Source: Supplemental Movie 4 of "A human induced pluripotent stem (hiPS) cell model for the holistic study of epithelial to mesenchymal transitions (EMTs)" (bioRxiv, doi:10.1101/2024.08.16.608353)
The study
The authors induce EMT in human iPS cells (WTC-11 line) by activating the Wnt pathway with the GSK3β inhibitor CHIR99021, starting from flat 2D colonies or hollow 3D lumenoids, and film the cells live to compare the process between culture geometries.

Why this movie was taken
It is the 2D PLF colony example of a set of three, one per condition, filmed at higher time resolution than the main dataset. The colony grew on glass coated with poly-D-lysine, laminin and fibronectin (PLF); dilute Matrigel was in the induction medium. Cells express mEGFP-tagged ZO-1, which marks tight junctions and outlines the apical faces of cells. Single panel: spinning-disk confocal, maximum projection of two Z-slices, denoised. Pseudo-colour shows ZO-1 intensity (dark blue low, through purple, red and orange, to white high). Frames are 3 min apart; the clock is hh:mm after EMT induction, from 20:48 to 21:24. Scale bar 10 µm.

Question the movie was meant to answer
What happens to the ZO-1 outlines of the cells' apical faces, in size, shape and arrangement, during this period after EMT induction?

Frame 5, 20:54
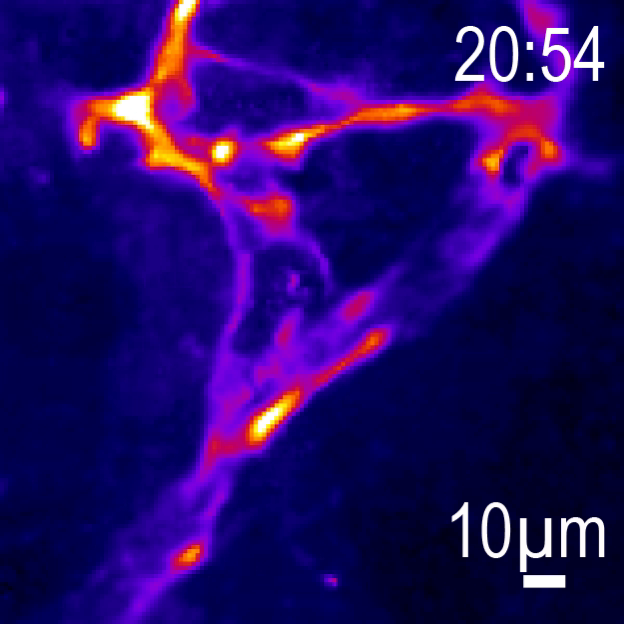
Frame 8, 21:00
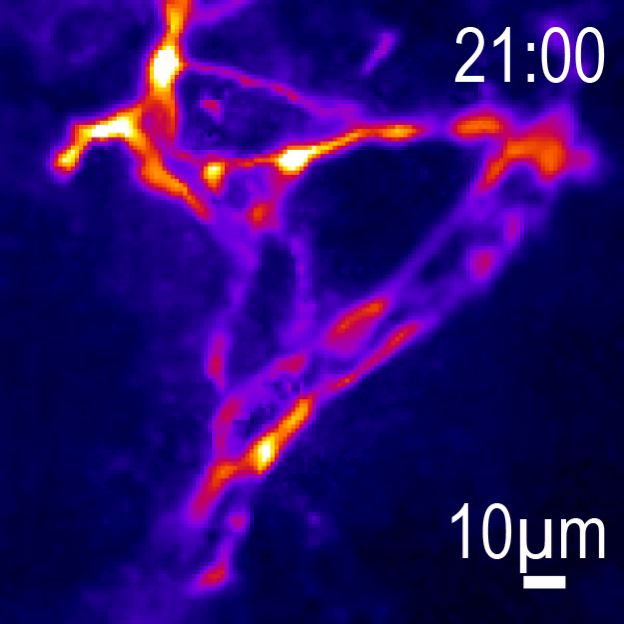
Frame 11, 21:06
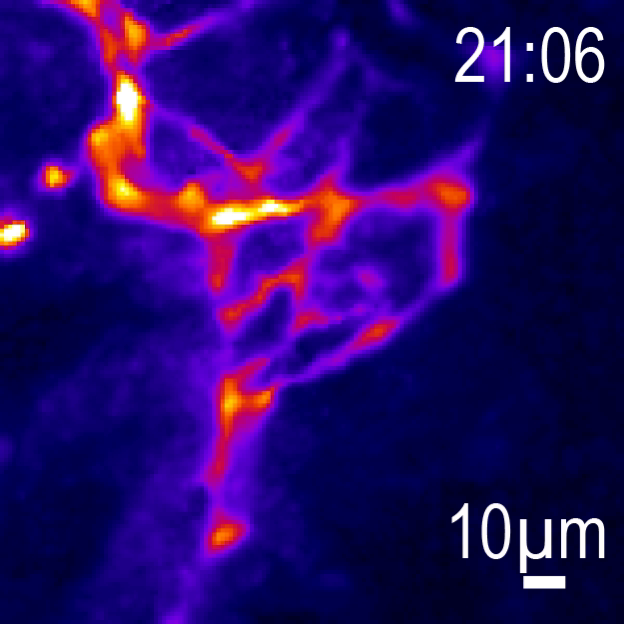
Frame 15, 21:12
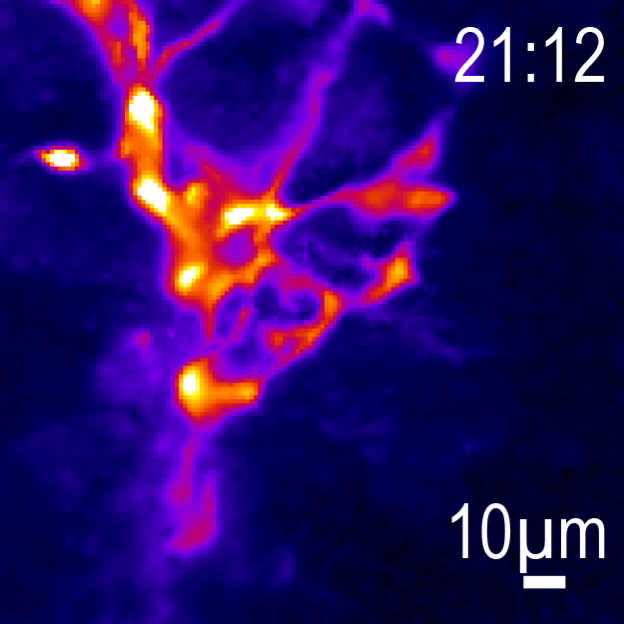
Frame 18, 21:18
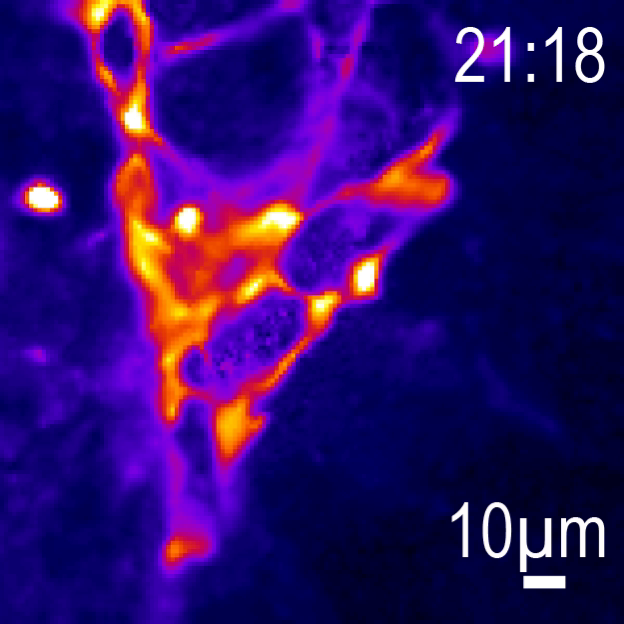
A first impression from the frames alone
The sudden contraction is lopsided: the far side collapses toward the side that had already lost its lateral junction. Seen: in the single 3-min step 21:03 to 21:06 the far corner and lower tip move a long way toward the upper left of the group, while the upper-left vertex hardly moves. The left-hand junction had been failing since 20:51. Inference: simple recoil after losing the left attachment should carry the group away from the broken side, which is opposite to the larger movement seen. A release of an attachment beyond the far corner, or a contraction pulse centred near the upper-left chain, fits better. The outline was nearly stable for 15 min before, so the change is threshold-like. A missed time point or stage shift could exaggerate the step, although a shift alone cannot bring the corners together.

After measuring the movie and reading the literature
Cell faces collapse sideways in one sudden step
In one group of human stem cells beginning to leave their sheet, the outlined area fell by about 40% between two pictures three minutes apart, with the far sides drawn towards a left edge that stayed in place as a junction and brightened; off-centre closing of a cell's top surface is the likeliest reading, but the force behind it was not tested.

What cannot be tested comes first. This is one event in one group, with no raw Z-stack, timestamps, fixed reference or force reporter. Cause is therefore inferred throughout.

The sudden step is there. Hand-traced area stayed at 289-320 um2 from 20:48 to 21:03 and was 170 um2 at 21:06. Of 12 intervals this one has the worst match even after the best shift, while other jogs of the field are corrected by a shift. Neither of the two other ZO-1 movies has such an outlier.

The direction is as described, with limits. Relative to the upper-left node, the outer far corner moves 57 px and the lower lozenge 75 px, a nearby dot 4 px. But the node itself moves 34 px, and background texture gave no trustworthy reference. Contraction about the group's own centre with a field shift is not excluded.

The first reader's premise fails: the left junction was dim and patchy, never absent, and afterwards brightened from a median of 47-70 to 105 at 21:06 and 169 at 21:18. What comes away is an arm outside the group.

What pulls the far side in? The distance from left dot to inner far corner shortens 262 to 141 px, while inner to outer far corner lengthens 61 to 119 px, robust to 15 px tracing error. A pull from inside the closing face would do this; release beyond the corner should not. But it rests on recognising the inner corner across three minutes. From a neighbouring bend the outer distance is unchanged (1.04), and the lower outer segment is unchanged within error (1.11). I therefore hold off-centre apical closure at about one in two.

The paper shows this event. Fig. 7D outlines the large face and its neighbour shrinking to points, off to the left, and the text says faces shrink to a point, often together. Its 12-min panels do not reveal the single step, and a keyword search found no discussion of it. By eye, 6 of 7 outlined faces end at or beyond an edge, 1 of 7 inside, drift included. Figs 8 and S6 add nothing on timing. In mouse, Francou et al. already report pulsed constriction with unequal junction shrinkage.

A missed time point or change of plane remains possible. Movie 4's scale bar disagrees about threefold with Fig. 7D and Movies 5-6.

Verdict: a real, abrupt, asymmetric step, probably ordinary off-centre apical closure; modest interest.

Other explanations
1. Release of an attachment beyond the far corner or lower tip. For: those points move most. Against: recoil should shorten the outer segments; inner-to-outer far corner lengthens (1.9) or is unchanged from bend J (1.04), lozenge-bottom spot 1.11 within error. Not excluded. About 18%. 
2. Contraction about the group's own centre plus field shift. For: shared shift and other jogs in this movie; the detached left fragments moved further left and down than the node, so with them as reference the node also moves inward; affine residual barely above error. Against: mixed shortening and lengthening along the upper chain. About 14%. 
3. Missed time point, plane change or tilt exaggerating the step. For: two-slice projection, no raw stack; clock may be frame-derived. Against: frame mean 26.2 to 27.3 and saturation 0.14-0.22% across the step; new state persists. About 15%, can coexist. 
4. Recoil from loss of the left junction. Against: it persists and brightens, and motion is towards it. About 3%.

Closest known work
PMC10171865 (Francou et al., eLife 2023; opened): ZO-1-GFP in mouse gastrulation EMT. Same: apical constriction in pulses with stable phases between, junctions of one cell shrinking at different times and amounts, ingression alone or in small groups. Differs: mouse embryo, faces 20-80 um2, 25-90 min, mean 1.1 um2/min, 5-min sampling. Left as new: one human example of a larger face with most closure in one 3-min interval. PMC7616279 and PMC8460252 were seen as search results only, not opened.

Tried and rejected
Background block matching as drift reference: weak, inconsistent, one region contaminated by scale-bar text. RGB-sum brightness for junction intensity: colour map not monotonic in that sum; a check intensities discarded, repeated after inversion. Cross-correlation script error, rerun. Watershed of the face before the step: unstable, not used. Affine residual as proof of non-uniformity: withdrawn, too close to tracing error. Literature searches cover titles and abstracts only.

